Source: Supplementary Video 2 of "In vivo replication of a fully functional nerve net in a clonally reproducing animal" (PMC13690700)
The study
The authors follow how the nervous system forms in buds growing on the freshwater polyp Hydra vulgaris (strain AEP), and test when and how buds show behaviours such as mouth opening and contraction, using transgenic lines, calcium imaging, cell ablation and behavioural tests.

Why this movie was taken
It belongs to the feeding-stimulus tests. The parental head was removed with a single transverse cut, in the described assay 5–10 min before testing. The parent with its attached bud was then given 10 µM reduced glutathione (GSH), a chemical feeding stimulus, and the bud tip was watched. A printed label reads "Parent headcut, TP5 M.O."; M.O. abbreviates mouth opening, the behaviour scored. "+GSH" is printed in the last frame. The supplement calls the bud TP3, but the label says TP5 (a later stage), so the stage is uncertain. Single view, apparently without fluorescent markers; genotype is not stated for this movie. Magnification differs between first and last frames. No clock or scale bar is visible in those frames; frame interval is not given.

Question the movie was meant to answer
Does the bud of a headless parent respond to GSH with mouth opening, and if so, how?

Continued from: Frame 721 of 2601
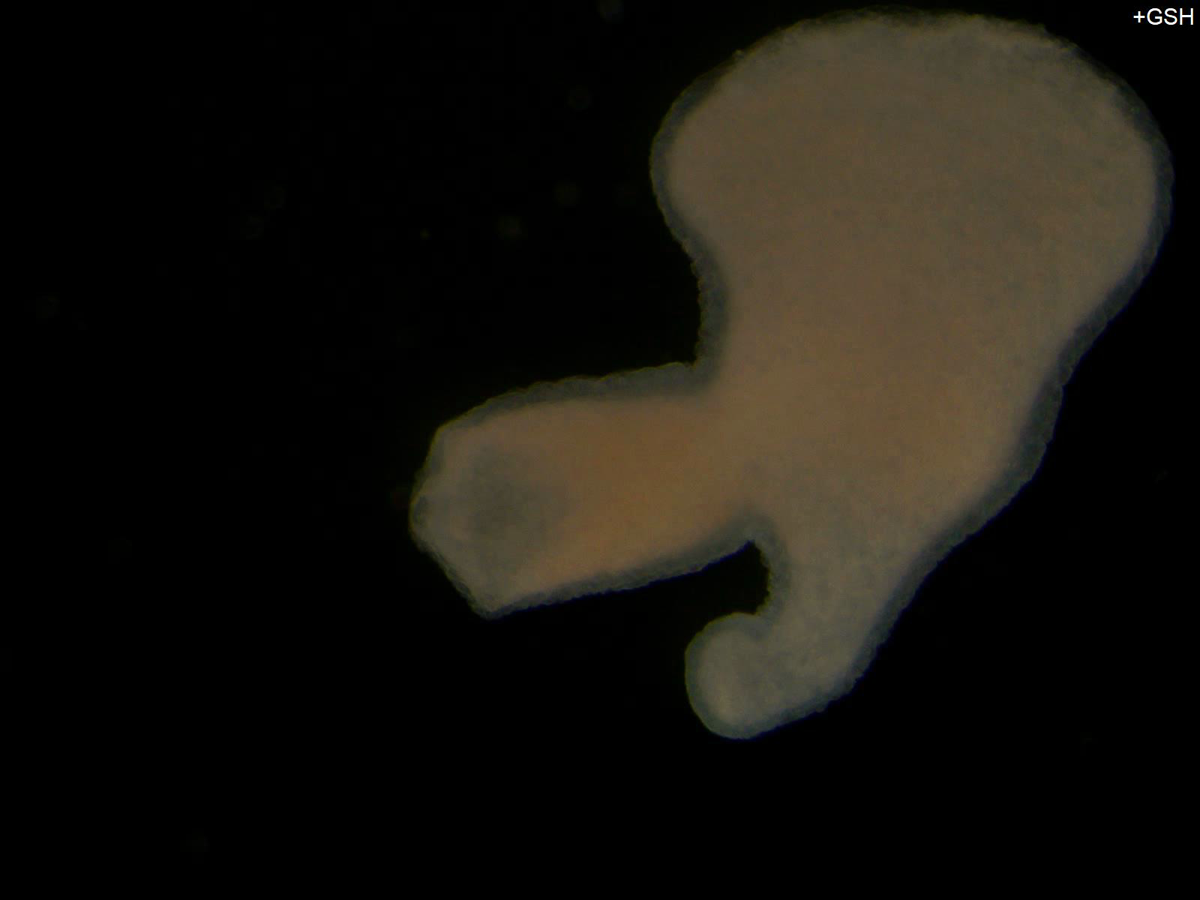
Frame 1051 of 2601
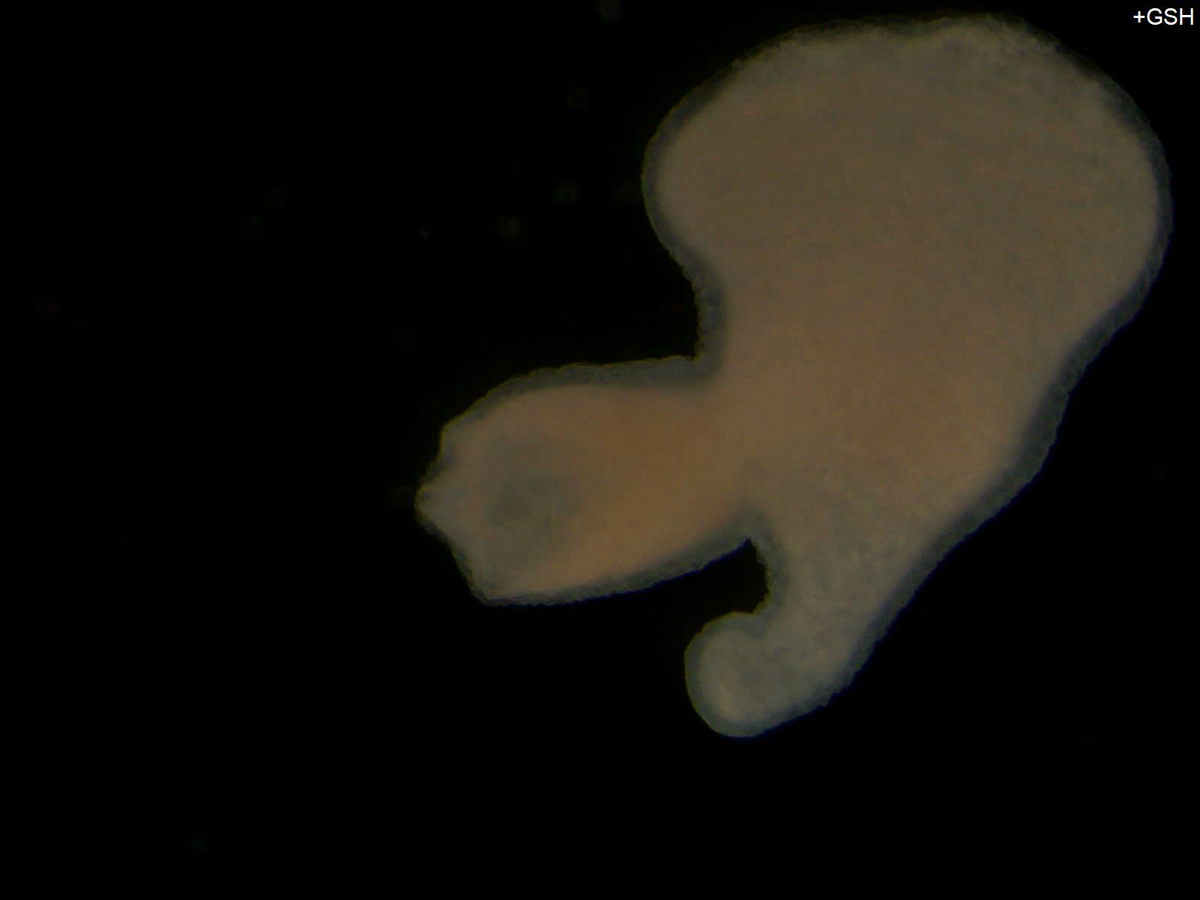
The bud's mouth region is recovering further under glutathione, with one partial rebound. The hypostome draws into a smaller, more pointed cone while its dark lens shrinks through about frame 886. The tip then pushes out slightly and the lens enlarges again between about 951 and 1006, before fading almost completely by now. The waning and brief return suggest that tension around the mouth is being released unevenly, although a pulse of gut fluid could also move the tip. From about frame 886 the epithelium between the cone and one neighbouring corner also dips inward.

Behind the head, the bud column becomes about 4% shorter and 7% wider, taking a barrel shape, and the angular corners soften. Shortening of longitudinal ectodermal processes, or gut fluid gathering within the bud, would fit. This fuller shape argues against simple deflation of the bud as the reason the knob sank. The parent's cut end bulges slightly on the bud side but the parent does not narrow, so nothing here suggests fluid leaving it. Both changes are slow, unlike a contraction burst.

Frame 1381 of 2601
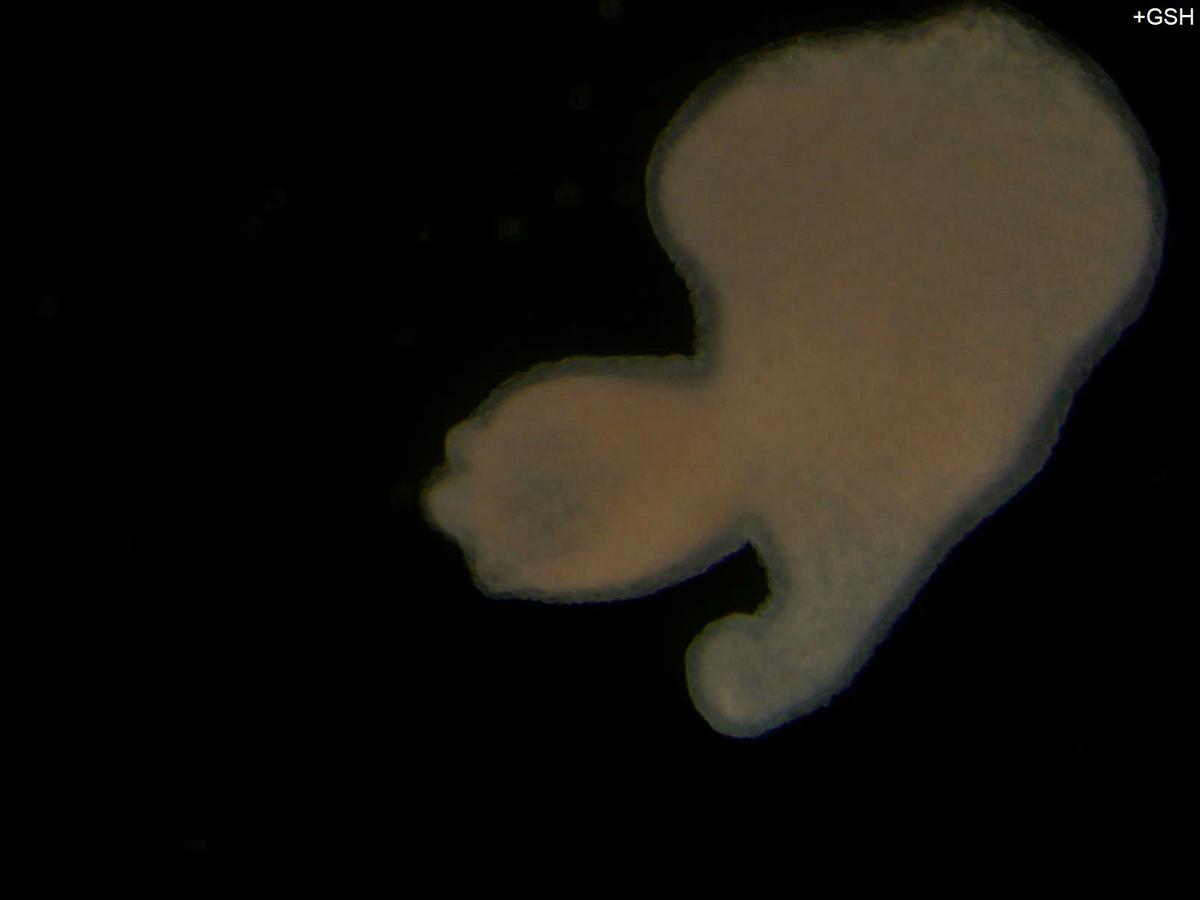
The bud's mouth now looks closed, although glutathione is still present. The last trace of the dark lens disappears by about frame 1100, and pale, dense tissue fills the tip to just beneath the ectoderm, as expected when hypostomal endoderm again reaches the mouth. The hypostome meanwhile sharpens: the epithelium on both sides of the cone sinks inward, clearly from about frame 1161 to 1216 and more slowly afterward, until a narrow nipple stands between two small bumps. This nipple is therefore a different posture from the earlier translucent knob.

The bumps are probably the tentacle rudiments, now more distinct because the tissue between them has drawn in. The tip itself does not advance and even retreats slightly, so the nipple comes from its flanks sinking more than from pressure pushing it out. Local shortening of epitheliomuscular processes around the hypostome's base would fit, though slack tissue buckling as the head shortens could look similar.

The bud column becomes only slightly more rounded. The parent's stump draws up into a low peak as its shoulder beside the bud flattens, a slow change that may reflect its own muscle tone or wound closure.

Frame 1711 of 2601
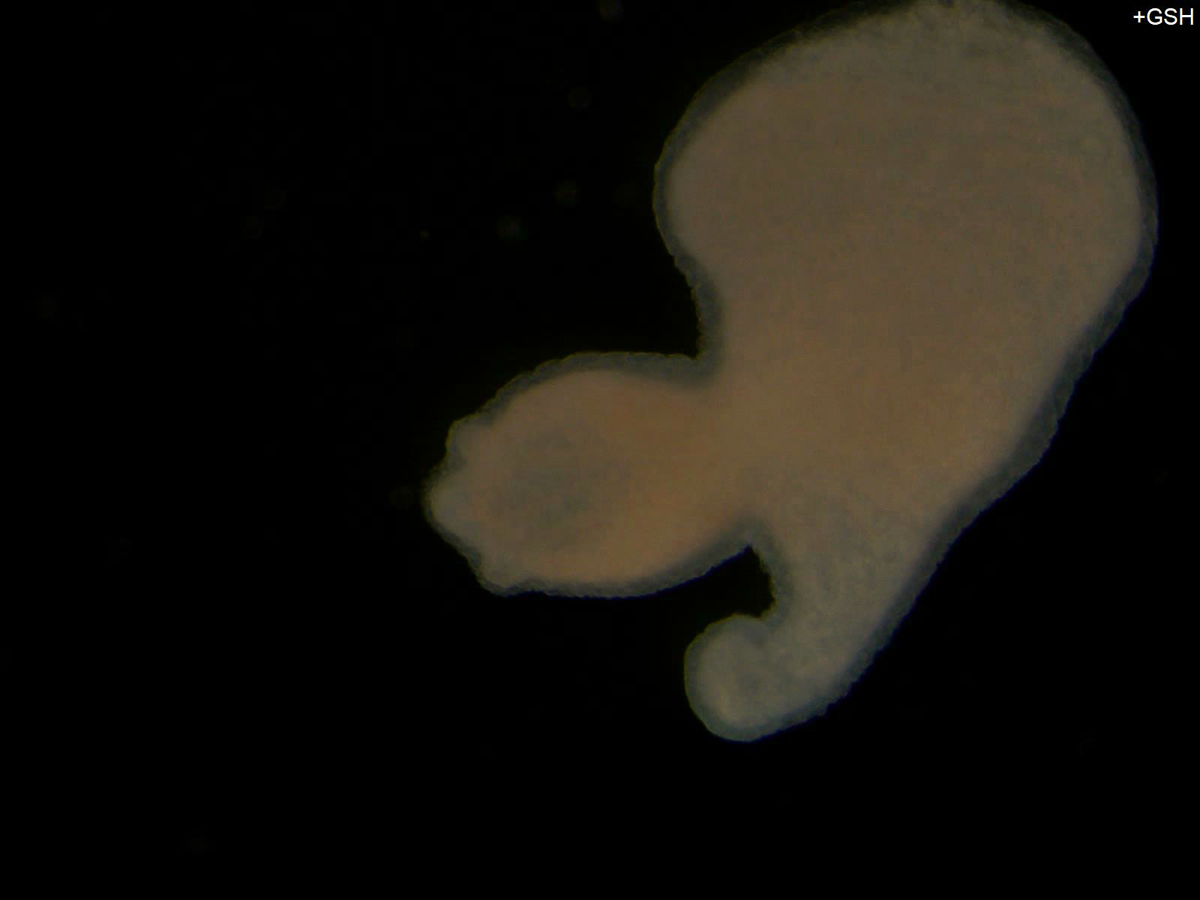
The bud's hypostome is releasing its narrow nipple posture, still closed under glutathione. The nipple persists through about frame 1546. The grooves beside it then become shallower, and by now it has merged into a broad, low cone with an unbroken rim. The tip barely moves, so its flanks are refilling rather than the cap being pulled back. Relaxation of the tension that probably drew in the hypostome's base would fit, as would gut fluid pushing the slack flanks out. This second reversible reshaping supports posture changes in the oral epithelium, but their link to glutathione is unproven.

One corner flattens into the shoulder while the other sharpens into a small bump, so the distinct bumps I called tentacle rudiments partly reflected folding between them.

The bud column hardly changes. The parent gradually becomes about 4% narrower as its stump extends beyond the field, suggesting slow elongation, probably through endodermal circular processes tightening or longitudinal ectodermal ones relaxing. It shows no contraction burst.

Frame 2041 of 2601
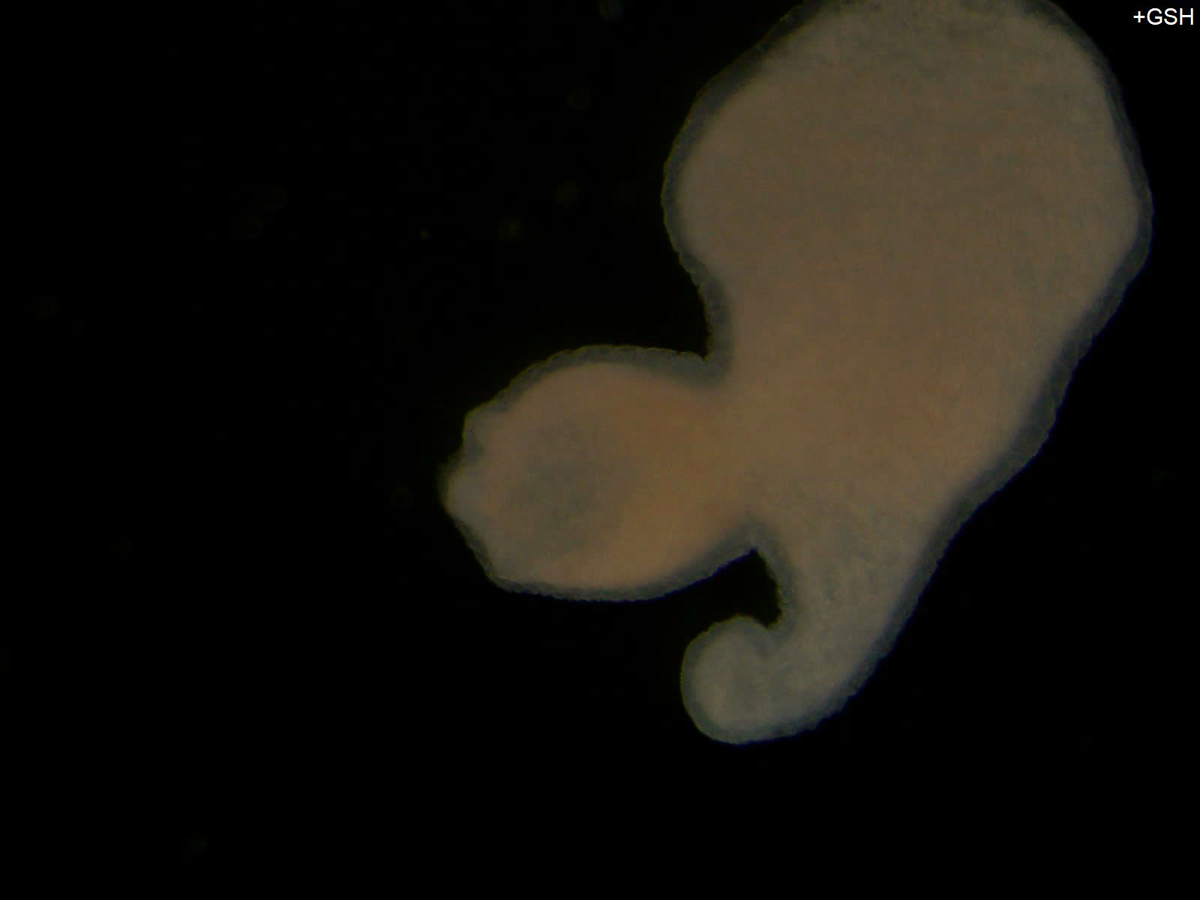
The bud's oral epithelium folds inward again under glutathione, this time mainly on one side, and the mouth stays closed. The hypostome first eases into a lower, blunter dome through about frame 1876. From about frame 1931 a groove then deepens between it and the corner on the side facing the parent's stump, leaving a small pale tip with an unbroken rim. The opposite flank stays almost straight and its bump flattens, so the tension probably acts locally and unevenly around the hypostome's base. A symmetrical radial pull, as in adult mouth opening, would not predict this.

The bud also becomes roughly 4% shorter and wider as its tip draws back. Mild shortening of its longitudinal ectodermal processes would fit, and the groove could partly be slack tissue buckling as a result. The parent narrows by another 2% or so, so gut fluid moving into the bud might help round it, but no flow is visible. All of this is gradual, with no contraction burst.

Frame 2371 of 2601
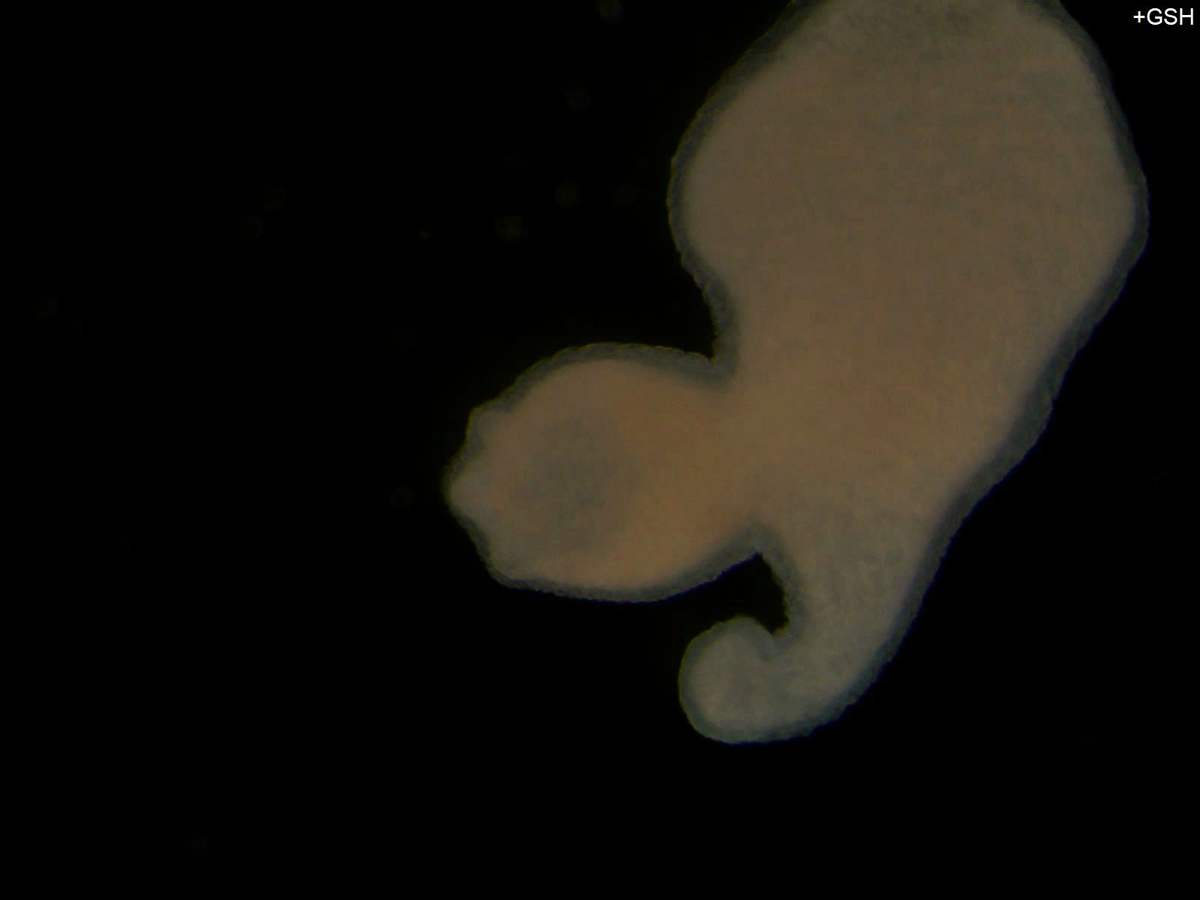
The bud's oral epithelium mostly holds its puckered posture under glutathione, and the mouth stays closed. The groove on the flank facing the parent's stump lasts through most of the interval and looks somewhat shallower by the end. The opposite flank may dip slightly, so the small pale tip now looks more evenly set off between the two corners. These differences are near the limit of resolution, but they would fit tension around the hypostome's base becoming less one-sided.

The rim remains unbroken, and the bud changes by only about 1% in length or width, so its earlier slight shortening has nearly stopped. The parent's upper column narrows by roughly another 2% without matching swelling of the bud. This weakens my suggestion that fluid displaced from the parent is rounding the bud; slow parental elongation is more likely, though its upper end lies out of view. The peduncle shifts slightly from the bud while the foot stays curled, and neither polyp shows a contraction burst.

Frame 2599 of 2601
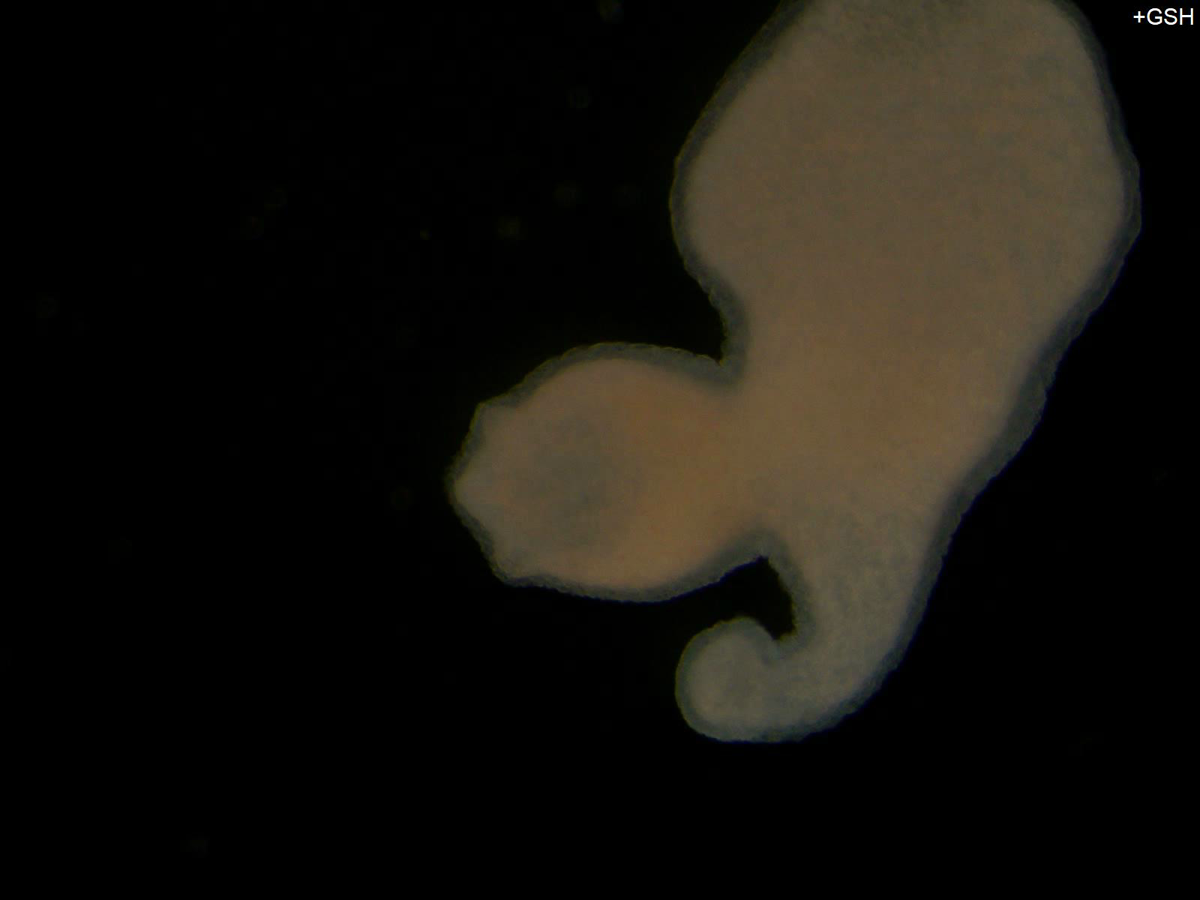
The bud's oral epithelium is releasing its one-sided pucker, and its mouth still looks closed as the movie ends, with pale, dense tissue filling the tip. The groove facing the parent's stump shallows gradually until that flank runs almost straight from the blunt tip to a now sharper corner, probably a tentacle rudiment. The tip stays nearly in place, so relaxing tension at the hypostome's base or refilling by gut fluid would both fit.

The bud column keeps its girth and does not shorten. The parent narrows by another 2% or so, and its wall moves inward beside the bud's base, consistent with slow elongation or changing circular tone. There is no contraction burst.

Under glutathione the bud's head has thus gone through a translucent-cap response, most likely a small and transient mouth opening, followed by closure and repeated puckering. The bud can therefore reshape its mouth region without the parental head, but the movie does not show that glutathione or bud neurons drive it. An untreated headless control and nerve-activity imaging would be needed to separate these.

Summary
A headless Hydra parent and its attached bud form connected, double-walled tubes. In such tubes, epitheliomuscular cells working against gut fluid set posture. In adult Hydra, contraction of ectodermal fibres stretches the mouth site until it opens (PMC11925399), and glutathione triggers this during feeding.

At frame 1 the bud's blunt tip is filled with dense tissue. After the +GSH label appears (by frame 11), a dark, translucent cap forms behind a thin rim from about frames 100–145, and the hypostome draws into a small knob. The cap is darkest at about 391–541, shrinks abruptly at about 541–556, rebounds briefly near 630–645 and 951–1006, and is gone by about 1100. This is most likely a small, transient mouth-opening response. A narrow, dense nipple then forms by about 1216–1381, persists to about 1546 and broadens by 1711. A one-sided groove develops from about 1931 and shallows by 2599.

Meanwhile the bud shortens by about 14% between frames 391 and 2599, part of it the lost knob, and rounds into a barrel. The parent keeps its width until about frame 1160, then narrows by about 10%. No sudden whole-body contraction occurs. Frame interval is unknown, so real durations are too.

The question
Probably yes. After the GSH label appears, the headless parent's bud makes a small, reversible response at its mouth site: compare frame 1 with frames 295–541, when a translucent cap lacking dense endoderm projects, and with frame 1381, when pale tissue fills the tip again. The authors name this movie a mouth-opening response. The companion bud with its parental head intact, given the same name, forms the same kind of cap, larger and still present at the end, with a rim that is likewise unbroken in profile. The hole itself is not resolved in this side view, so opening is inferred from the cap.

The response is local, builds gradually and needs no parental head. One animal, a baseline of only a few frames and no untreated headless control leave glutathione dependence and neural control unresolved. With one bud per condition and uncertain stages, the smaller, shorter response cannot be blamed on head removal.

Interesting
1. The cap subsides although glutathione is still present, first in an abrupt step and then with partial rebounds. This could reflect desensitization or fatigue of a young circuit, or muscle tension released in stages. The time course is clear, but neural control is a guess. Calcium imaging of bud neurons and epithelial cells, with repeated glutathione and neuron ablation, would test it.

2. The bud becomes about 19% wider between frames 721 and 2599, and its warm-toned proximal zone appears shorter while the head region does not. Shortening may therefore be concentrated near the base. I am sure of the rounding and less sure of the regional difference, since rotation could mimic it. Tracking labelled epithelial cells would test it.

3. Between frames 391 and about 1160 the bud widens by about 15% while the parent's width rises by about 2%; only then does the parent narrow, by about 10%. Fluid pressed from a narrowing parent therefore cannot explain the early rounding. The bud may shorten its own column or take up fluid once its mouth closes, and the parent may simply elongate after cutting. The timing is measured, the causes are guesses. Dye in the gut cavity and a wider view would distinguish these.

